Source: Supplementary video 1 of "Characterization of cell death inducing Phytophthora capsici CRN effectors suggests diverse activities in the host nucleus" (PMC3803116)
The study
CRN effectors are proteins that oomycete pathogens deliver into plant cells. The authors express three of them, one at a time, in Nicotiana benthamiana leaves by infiltrating Agrobacterium, and compare where each protein goes and what it does to the plant cell.

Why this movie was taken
It accompanies the confocal localisation work, as a check on the condition of the imaged cells. Leaf cells express the effector CRN20_624 and were filmed live 48 h after infiltration at low bacterial density (OD 0.05). Grey is transmitted light. Green should be the EGFP tag fused to CRN20_624. The blue channel is not explained in the caption, so what it reports is unsure. One panel; 40× water dipping lens, 3.2× zoom. Scale bar 20 µm (printed in red). The file has 40 frames; the frame interval and total duration are not given. Other movies show two other effectors and an empty-vector (free GFP) control.

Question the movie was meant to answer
What is the state of cells expressing this effector at the time of imaging, judged by whether anything moves inside them, and where is the green signal?

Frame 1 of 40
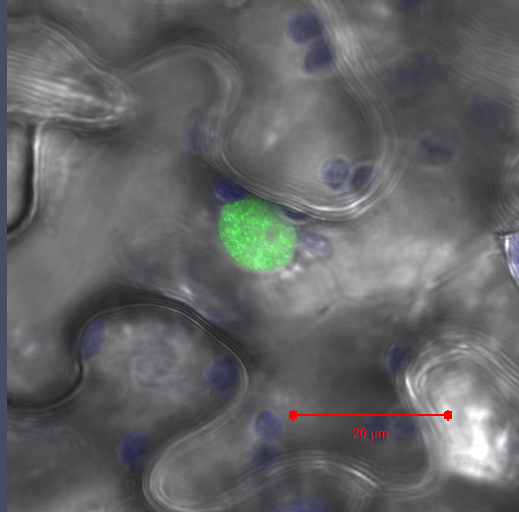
These are epidermal pavement cells of a *N. benthamiana* leaf, interlocked through lobed walls. In such cells a large central vacuole normally presses the cytoplasm into a thin layer under the wall, crossed by strands, and myosins hauling organelles along actin drive streaming. Streaming needs ATP, an intact cytoskeleton and a sound vacuole, so it is a good sign of life; the experiment asks whether it persists while the cell makes CRN20_624.

EGFP-CRN20_624 is concentrated in one oval nucleus, about 10 µm long, lying against the wall of a neighbouring lobe. The protein fills the nucleoplasm in a fine speckle, which may be uneven chromatin binding or partly detector noise. A small, dimmer round region is probably the nucleolus, from which the effector seems depleted. No cytoplasmic rim is evident, so the tagged protein is mostly imported and retained rather than spread through both compartments as free GFP usually is.

The unexplained channel marks discs of 3–4 µm along the walls and beside the nucleus, probably plastids seen by chlorophyll autofluorescence. Granules cluster at the nucleus, and faint lines cross the cell beyond it, perhaps cytoplasmic strands. The smooth nucleus and lack of obvious cytoplasmic collapse suggest an intact cell, but only later frames can show movement.

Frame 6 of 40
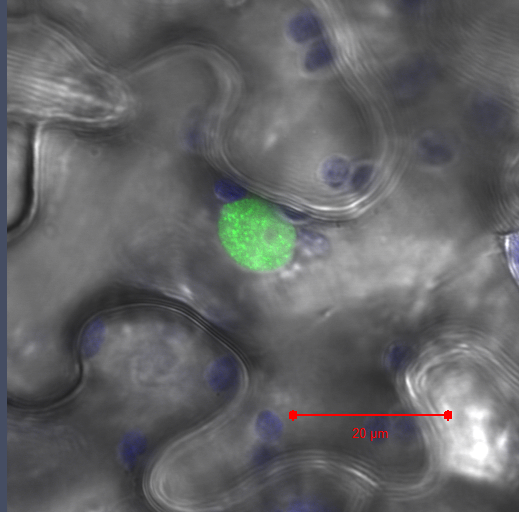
The cytoplasm of the expressing cell is moving, and some of its small bodies travel steadily in one direction. On the far side of the nucleus from the forked strand, a dark body about 1 µm across leaves the neighbourhood of the wall and advances nearly 3 µm from frame 1 to 6, without turning back. On the strand's side, small granules between the nucleus and the fork shift 1–2 µm, all away from the nucleus and toward the fork. Steady, shared direction is what organelles carried by myosin along actin would give, or granules swept in a driven cytoplasmic stream; Brownian jitter alone would not. What the granules are is not labelled; Golgi bodies, mitochondria or other vesicles are all possible.

The thin strands themselves are being remodelled: the fine line descending from the nucleus shifts and fades, while the refractile streak at its lower end stays.

The nucleus and the plastids around it barely move, which is usual for bulky organelles tethered in the cortical layer. EGFP-CRN20_624 remains confined to the nucleoplasm, with no visible leak into the cytoplasm. The dim round region persists in the same place, supporting its reading as the nucleolus.

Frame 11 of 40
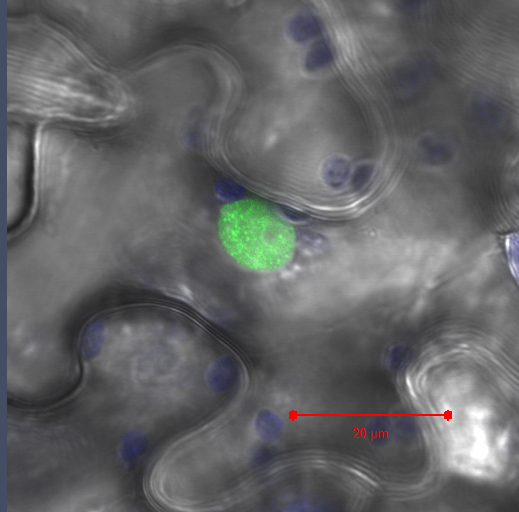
The expressing cell remodels a cytoplasmic strand and sends a burst of granules along another route. Between the nucleus and the lower neighbouring lobe, the refractile streak holds its place until frame 8, then jumps about 1 µm toward the lobe in a single frame. It is not lost: it now lies as a thin line running obliquely toward the foot of the forked strand. A strand slung across the vacuole would move this way if tension on it changed or an attachment slid.

From frame 9 a row of small granules emerges in the clear cytoplasm beyond the nucleus, strung along the same path as the earlier ones. Its leading members advance roughly 1–2 µm per frame toward the fork, well ahead of the slower granules seen before. Granules moving at different speeds in one direction along one path fit active transport or streaming along a strand. On the other side of the nucleus the dark body has paused, so movement here is of a stop-and-go kind.

The forked strand and the walls keep their places, so a focus shift of the whole field is unlikely. EGFP-CRN20_624 stays in the nucleoplasm at similar brightness, with the probable nucleolus still dim.

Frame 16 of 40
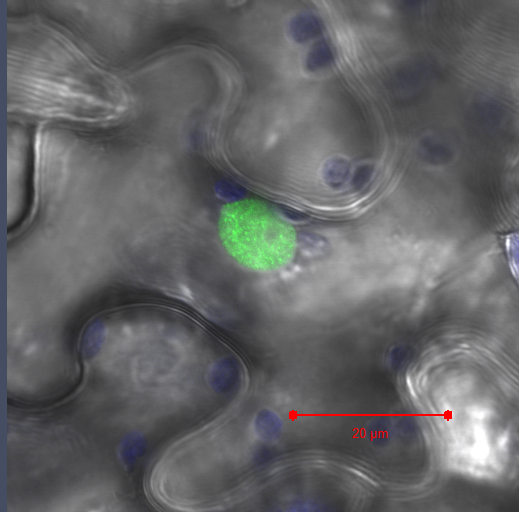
Granules in the expressing cell are carried on toward the forked strand, which explains why the cluster beyond the nucleus is no longer where it was. The leading granules cover about 3 µm in four frames, then slow near the fork, where granules gather; others follow more slowly along the same path. Movement that is one-way, along a shared path and punctuated by stops is typical of organelles driven by myosin along actin, although no cytoskeletal marker is present to show it. Unrelated focus changes or Brownian motion would not keep a common direction.

The oblique strand below the bright region is still present. It creeps by about half a micrometre more toward the lower neighbouring lobe and grows fainter. On the other side of the nucleus, the dark body that had paused moves on by about 1 µm toward the shadowed edge of the cell. The forked strand, the walls and nearby plastids hold their positions.

EGFP-CRN20_624 remains nuclear, and the nucleus neither shrinks nor fragments. The dim probable nucleolus stays put. The fine speckle keeps largely the same pattern from frame to frame, so most of it is real unevenness of the effector within the nucleoplasm, not detector noise.

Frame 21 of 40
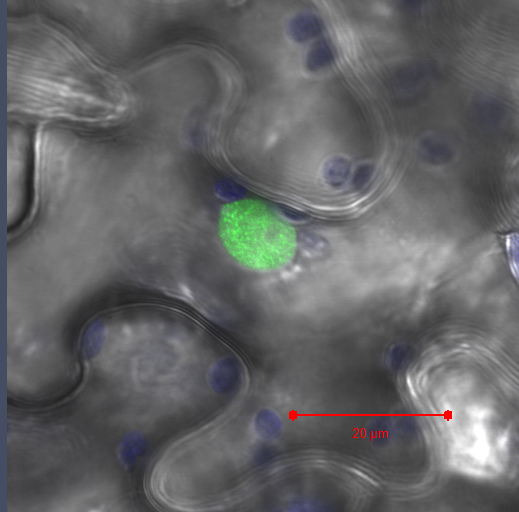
Transport toward the forked strand continues in the expressing cell, now as a few well-separated granules. A faint group lagging behind the earlier burst advances about 2.5 µm along the same path from frame 16 to 20. The brightest granule near the fork moves only about half a micrometre, and one behind it is at rest. Neighbouring granules on one path therefore move and stop independently, which argues for separate attachments to a track, or local knots in a stream, over bulk drift of the whole cell.

The oblique strand near the lower neighbouring lobe slips by a further 0.8 µm or so around frame 20 and weakens, as if it were merging with the layer at the wall or leaving focus. On the far side of the nucleus from the forked strand, a small speck comes into view at about frame 20 in the clear area.

The granules clustered at the nucleus and the plastids around it hold their places, as expected for material held in the perinuclear cytoplasm. EGFP-CRN20_624 stays in the nucleoplasm with the probable nucleolus still dim. The nucleus has turned by about 2° since the start, judged by its own speckle, while the walls have not. It keeps its outline, and there is no visible sign of nuclear breakdown or cell collapse.

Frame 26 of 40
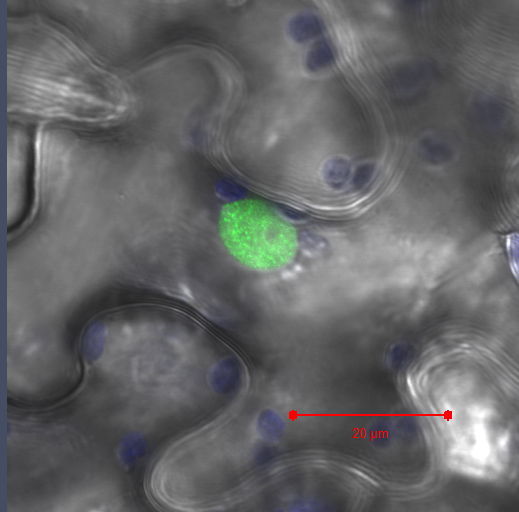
The expressing cell shows two kinds of small-particle movement at once. Near the forked strand, the brightest granule keeps advancing toward the fork, by slightly under 1 µm, while the one behind it stays almost at rest. On the far side of the nucleus, the lone speck that was already present five frames ago wanders back and forth within about 2 µm and ends close to where it began, changing appearance as it moves in and out of focus. That behaviour suits a particle diffusing freely in the vacuole, or on a very slack strand. The contrast with the granules near the fork strengthens the reading that those are carried along a track.

The oblique strand near the lower neighbouring lobe fades out by about frame 25. The plastids around the nucleus and under the lower lobe stay within 0.1 µm of their places against the walls, so the larger organelles are anchored while the small ones travel.

EGFP-CRN20_624 remains within a smooth-edged nucleus, with the probable nucleolus still dim. Granule traffic therefore continues in a cell whose nucleus shows no breakdown or leakage of the effector.

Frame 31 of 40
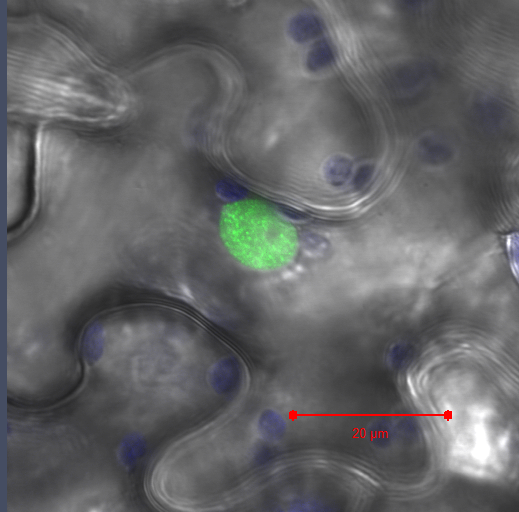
Granules in the expressing cell go on moving toward the forked strand. The leading one reaches its upper end and starts along it, advancing a little under 1 µm; the follower, at rest for several frames, sets off again and covers about 1 µm in the same direction. Restarting after a pause and keeping the earlier direction is what re-engagement with a motor-driven track, or with a moving stream, would produce.

The lone speck on the far side of the nucleus is lost for a frame, reappears about 2 µm away and moves on by 1–2 µm. It is probably the same particle, but the gap leaves that unsure. Its wandering would fit diffusion in the vacuole, so it says little about transport.

The mottling along the forked strand changes as granules pass, while the strand itself persists, and the bright granules and plastids around the nucleus stay grouped there. EGFP-CRN20_624 remains in the nucleoplasm, with the probable nucleolus dim and the nuclear edge smooth. The nucleus has now turned about 3° from its first orientation. The cell keeps its organisation and its small-organelle traffic.

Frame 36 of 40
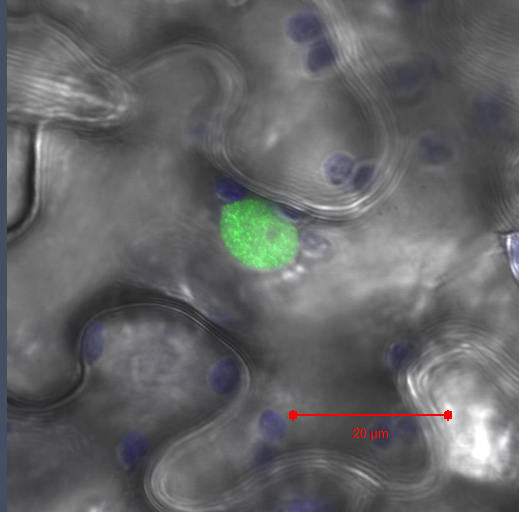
Traffic in the expressing cell passes through the forked strand. The two granules that came from the nuclear side now travel down toward its foot, about 1.5–2 µm each, and join others gathered there, so the mottling at the foot is made at least partly of arriving organelles. Their direction continues the earlier one, which supports driven movement along the strand.

Beside the nucleus, a dark granule slips about 1 µm past the neighbouring plastid. Near the upper neighbouring lobe, a few tiny dark specks lie in the clear cytoplasm; one holds its place throughout, while another settles closer to the wall. On the other side of the nucleus the wandering speck drifts about 2 µm toward the cell's shadowed edge and is lost. In the upper neighbouring lobe, which belongs to another cell, a plastid shifts by about 0.3 µm against its wall. With no frame interval, none of these displacements can be turned into a speed.

EGFP-CRN20_624 still fills the nucleoplasm around the dim, probable nucleolus, and the nucleus keeps its outline. Stable nuclear retention goes together with continuing granule movement, as expected of a living cell.

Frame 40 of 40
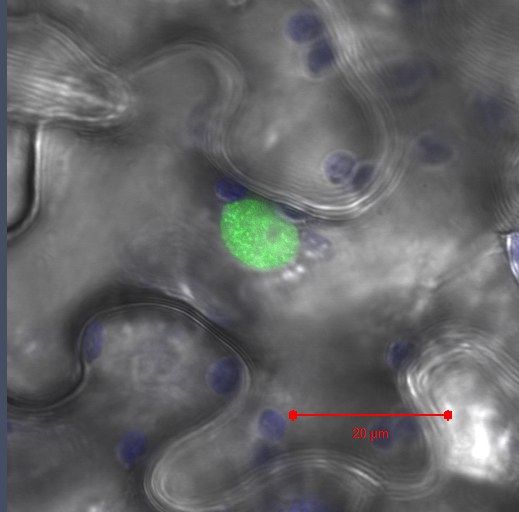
The expressing cell ends the movie with its architecture held and its granules still shifting, though over shorter distances in this last stretch. The granules gathered at the forked strand rearrange by a few tenths of a micrometre. The dark granule beside the nucleus advances slightly and then stops next to the plastid. One of the dark specks near the upper neighbouring lobe moves about 1 µm to the wall and disappears among the material lining it; the other stays where it was. Stops of this kind were seen before and were followed by new runs, so a quieter few frames do not show that transport has failed. In the upper neighbouring lobe, the plastid that had begun to shift has moved about 0.4 µm in all.

EGFP-CRN20_624 remains in the nucleoplasm around the dim probable nucleolus, with no visible cytoplasmic signal. That steady distribution fits continued nuclear retention and an intact envelope. The nucleus has turned by about 4–5° in total without changing much in shape. The cell shows no nuclear breakdown or collapse, and with directed granule movement earlier it is most likely alive. One plane and one cell cannot show whether the effector has slowed that movement.

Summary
A *N. benthamiana* epidermal cell makes EGFP-CRN20_624, imports it into its nucleus and retains it there, while small organelles still travel through its cytoplasm. With no frame interval, times are frame numbers only. Throughout frames 1–40 the effector fills a smooth, oval nucleus about 11 µm long, except for a dim spot that is probably the nucleolus. Brightness and outline hardly change.

Granules move from the nuclear side toward the forked strand, repeatedly and in one direction. A fast row covers about 1–2 µm per frame around frames 9–13; slower granules on the same path stop, restart and enter the fork by frames 31–36. On the far side of the nucleus a dark body runs nearly 3 µm in frames 1–6, pauses, then moves on. A strand below the nucleus jumps about 1 µm toward the lower lobe at frame 9, creeps further and fades by about frame 25. The nucleus turns 4–5° but, once a drift of about 0.25 µm shared with the walls is removed, it does not travel measurably. Most plastids stay within 0.1 µm; a few, some in neighbouring cells, shift 0.25–0.5 µm.

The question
The movie answers it for this cell. Location is clear in every frame: the tagged effector is in the nucleoplasm and low in the probable nucleolus. Signal along the cell's edge is under 1% of the nuclear level, although the display cuts the faintest signal to black. In the free-GFP control movie, by contrast, strands and the cytoplasm along the walls are plainly labelled. Things do move: granules can be followed for 2–3 µm in one direction along a shared path, which Brownian motion or focus change would not give. The cell is therefore most likely alive 48 h after infiltration, with working transport. Myosin-driven transport along actin is the likely cause, from other work in this species (PMC4591342), but no marker here shows it. One cell, one plane and unknown timing cannot show whether the effector slows it.

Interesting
1. Granules share one path and direction yet run and stop independently, and the fastest burst coincides with the jump of the strand below the nucleus. The directed movement is well supported; a link between the two is a guess. Timed imaging with actin and Golgi or mitochondrial markers, with and without latrunculin B, would test it.

2. EGFP-CRN20_624 is unevenly spread in the nucleoplasm. The speckle keeps its pattern between frames and turns with the nucleus, so it is real structure, perhaps chromatin binding. Exclusion from the nucleolus was shown for this effector with a fibrillarin marker (PMC3607596), but free GFP in the control also leaves a dim spot, so exclusion need not be specific to the effector. Histone co-labelling and FRAP, with free GFP alongside, would test binding.

3. CRN20_624 causes necrosis only after several days (PMC3607596), so this cell is probably seen before damage. Three plastids lie beside its nucleus, which is not unusual: uninfiltrated *N. benthamiana* cells had a median of two and a range of one to six, and *Agrobacterium* strain GV3101 alone raised the median to four or five (PMC4062310). Timed filming from 48 h until collapse would show whether granule movement fails before the nucleus changes.

